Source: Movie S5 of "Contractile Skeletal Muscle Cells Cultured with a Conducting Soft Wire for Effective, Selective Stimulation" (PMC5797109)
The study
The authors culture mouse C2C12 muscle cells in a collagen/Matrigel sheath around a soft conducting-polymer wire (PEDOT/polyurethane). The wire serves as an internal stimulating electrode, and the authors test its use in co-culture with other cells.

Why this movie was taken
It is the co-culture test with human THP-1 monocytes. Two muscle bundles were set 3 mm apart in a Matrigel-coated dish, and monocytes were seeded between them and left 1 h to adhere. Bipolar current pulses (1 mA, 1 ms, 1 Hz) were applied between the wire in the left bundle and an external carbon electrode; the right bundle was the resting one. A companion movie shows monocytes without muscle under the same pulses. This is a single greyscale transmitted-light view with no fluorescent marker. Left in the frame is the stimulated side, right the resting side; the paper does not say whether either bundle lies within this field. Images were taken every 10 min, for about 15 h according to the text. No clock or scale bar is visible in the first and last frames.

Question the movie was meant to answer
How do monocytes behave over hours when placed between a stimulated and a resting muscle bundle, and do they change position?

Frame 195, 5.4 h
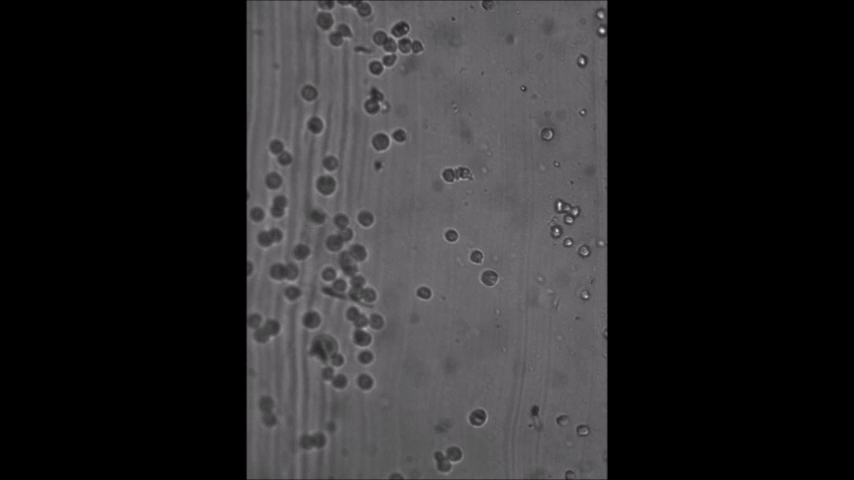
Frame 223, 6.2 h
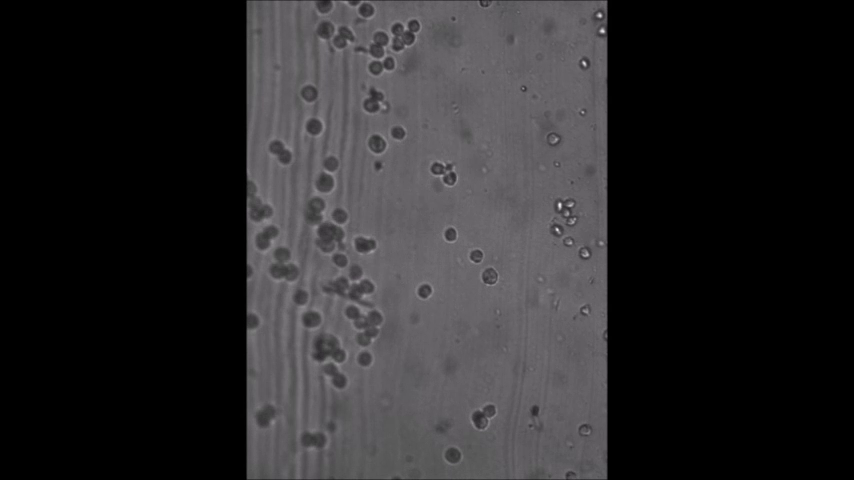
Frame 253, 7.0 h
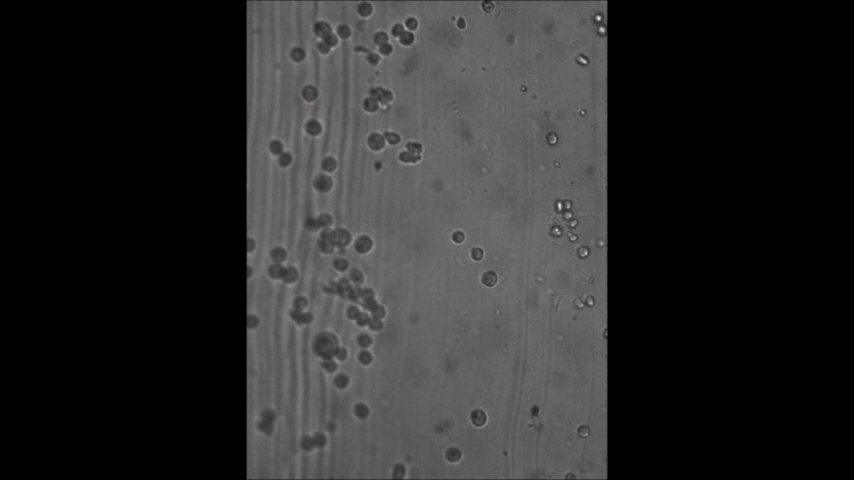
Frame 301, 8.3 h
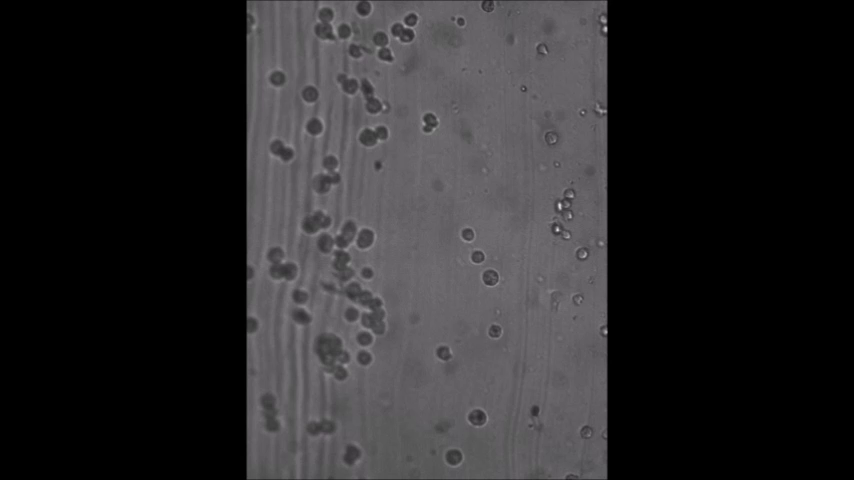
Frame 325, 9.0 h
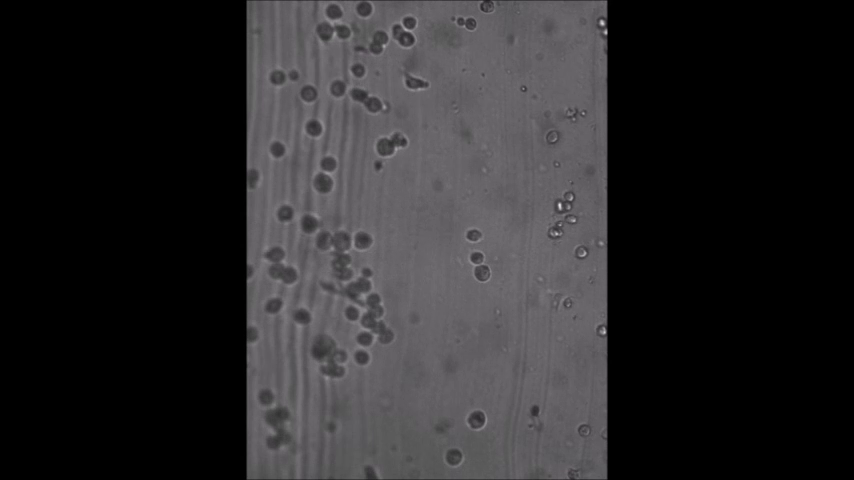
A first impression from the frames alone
There may be two kinds of movement: slow creep without the bias, and biased sprints. Seen: between about 6.4 and 9.0 h the uppermost of three long-anchored mid-gap monocytes creeps roughly two diameters toward the resting side and toward its neighbour. The largest of the three also edges up toward the middle one by 9.0 h. This is roughly a tenth of a diameter per 10 min interval, while sprinters in the same hours cover several diameters toward the stimulated side. Inference: creep may be the cells' own adhesive crawling, perhaps attracted to neighbours, whereas sprints may follow loss of adhesion and include transport by flow or slope. A single chemotactic response should bias both modes. This could explain why the direction is shared while its timing is individual.

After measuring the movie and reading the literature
Long monocyte moves have direction, short ones hardly
In one movie of monocytes between two muscle bundles, 95 of 109 long steps in the middle of the field went toward the stimulated side while short steps went almost equally both ways, and one cell crept slowly the other way; why they differ was not tested.

What cannot be settled comes first. Whether creep and sprints have different causes needs beads or fixed cells, adhesion or myosin inhibitors, faster imaging and a second movie. None is available, so cause is untested, and everything below describes one movie.

The reader described two creeping cells; one of two holds. The top cell sat still until 6.3 h, moved 25 px (about two diameters) toward the resting side by 9.3 h, and stopped beside its neighbour, while fixed debris moved less than 0.1 px. Its changing outline suggests crawling. The largest cell did not creep: it stayed within about 5 px for almost nine hours, hopped 9 px, then was gone. A large cell appears 100 px toward the stimulated side, but I could not prove it the same cell: its area did not match because it merged with the cluster. The middle cell's departure at 12.6 h is equally unproven. Switching within one cell is therefore only inferred.

The reader's main contrast holds for steps. In the mid-gap 95 of 109 long steps went left (cosine 0.72, interval 0.61 to 0.82), against 287 of 565 steps under 2 px (0.03). For isolated cells, steps of 4-8 px, above localisation noise, were 30 of 53 left (0.06) and long ones 43 of 52. Scrambling the image order removes most of the bias.

Several results go against two separate modes. Bias rises through 4-12 px rather than breaking, and all-cell 4-8 px steps already lean left (0.13, interval 0.01 to 0.24). Net creep per cell over 2 h is 0.30 (0.00 to 0.58) for all cells, so weak direction in creep is possible. In the movie without muscle long steps are nearly undirected overall (64 of 106), yet its isolated ones lean left too (14 of 20). My test for a lean before departure proved uninformative, since only about half of the 13 track ends were real departures.

One programme in which direction appears as cells polarise explains all this, and speed-persistence coupling is known. The median sprint, about 5 um/min, equals the paper's 5.1 and published THP-1 speed on Matrigel, 4.8, which favours active chemotaxis; passive transport of some cells is not excluded.

The paper reports responders and non-responders, plots only the ten most active, and says no cell went toward the resting bundle. The top cell is a one-cell exception. Figure 6 and supplement page 3 add nothing on migration. Modest novelty: a new case of a known kind.

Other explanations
1) One motility programme in which direction appears as the cell polarises and speeds up. For: bias rises through 4-12 px without a clean break; speed-persistence coupling is known; localisation jitter of ~1-1.6 px on still cells dilutes steps under ~2-4 px. Against: a long tail in S5 step lengths, though linking errors feed it. 0.6, and compatible with the best explanation.
2) Loss of adhesion then passive transport by flow or slope. For: if identity holds, the largest cell covered ~100 px (~18 um/min) in one interval; focus differs across the field. Against: median sprint speed equals active THP-1 speed; S6 lacks strong common direction, but also lacks the bundles that could shape flow. 0.25 for some sprints; not tested.
3) Creep toward neighbours. For: the top cell stopped near its neighbour. Against: cos toward the nearest neighbour 0.25-0.28 in S5 mid-gap and 0.14-0.29 in S6, n=7-23, no significance test. 0.15.
4) Field or camera bias. S6 isolated long steps are 14/20 left, so part of the leftward share may be method or set-up; it is far smaller than in S5. 0.1 as the main cause.
5) Stage drift for the top cell: rejected.

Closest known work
Nearest: PMC2855346 (opened, passages): THP-1 on Matrigel-coated glass migrate toward CCL2 at 0.08 um/s; same cells, coating and speed; the passages read do not split steps by size. PMC7237209 (opened, passages): coupling of speed and directional persistence in zebrafish and mouse T cells and Dictyostelium; persistence, not bias to a source. PMC5797109 (opened): responders and non-responders in this very movie. PMC4328143 (not opened, abstract): stochastic switch to fast amoeboid motility in zebrafish cells. Left as new: only the step-size dependence of direction in this one co-culture movie and the single counter-directed creeper.

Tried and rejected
Drift as cause of the top cell's creep. Creep of the largest cell. Nearest-neighbour attraction (weak, also in S6). Lean before departure: 7 of 13 track ends leftward, but by eye only about half of the 13 are real departures and several are cluster changes or lost tracks, so that test is uninformative and withdrawn. Size match to prove the largest and middle cells' jumps: failed. Long links as a linking artefact: not supported, though the 60-90 px bin is unreliable. Whole-field 40-140 px tallies discarded for crowding. Mixture fits do not settle the number of modes. Literature searches gave no direct match.

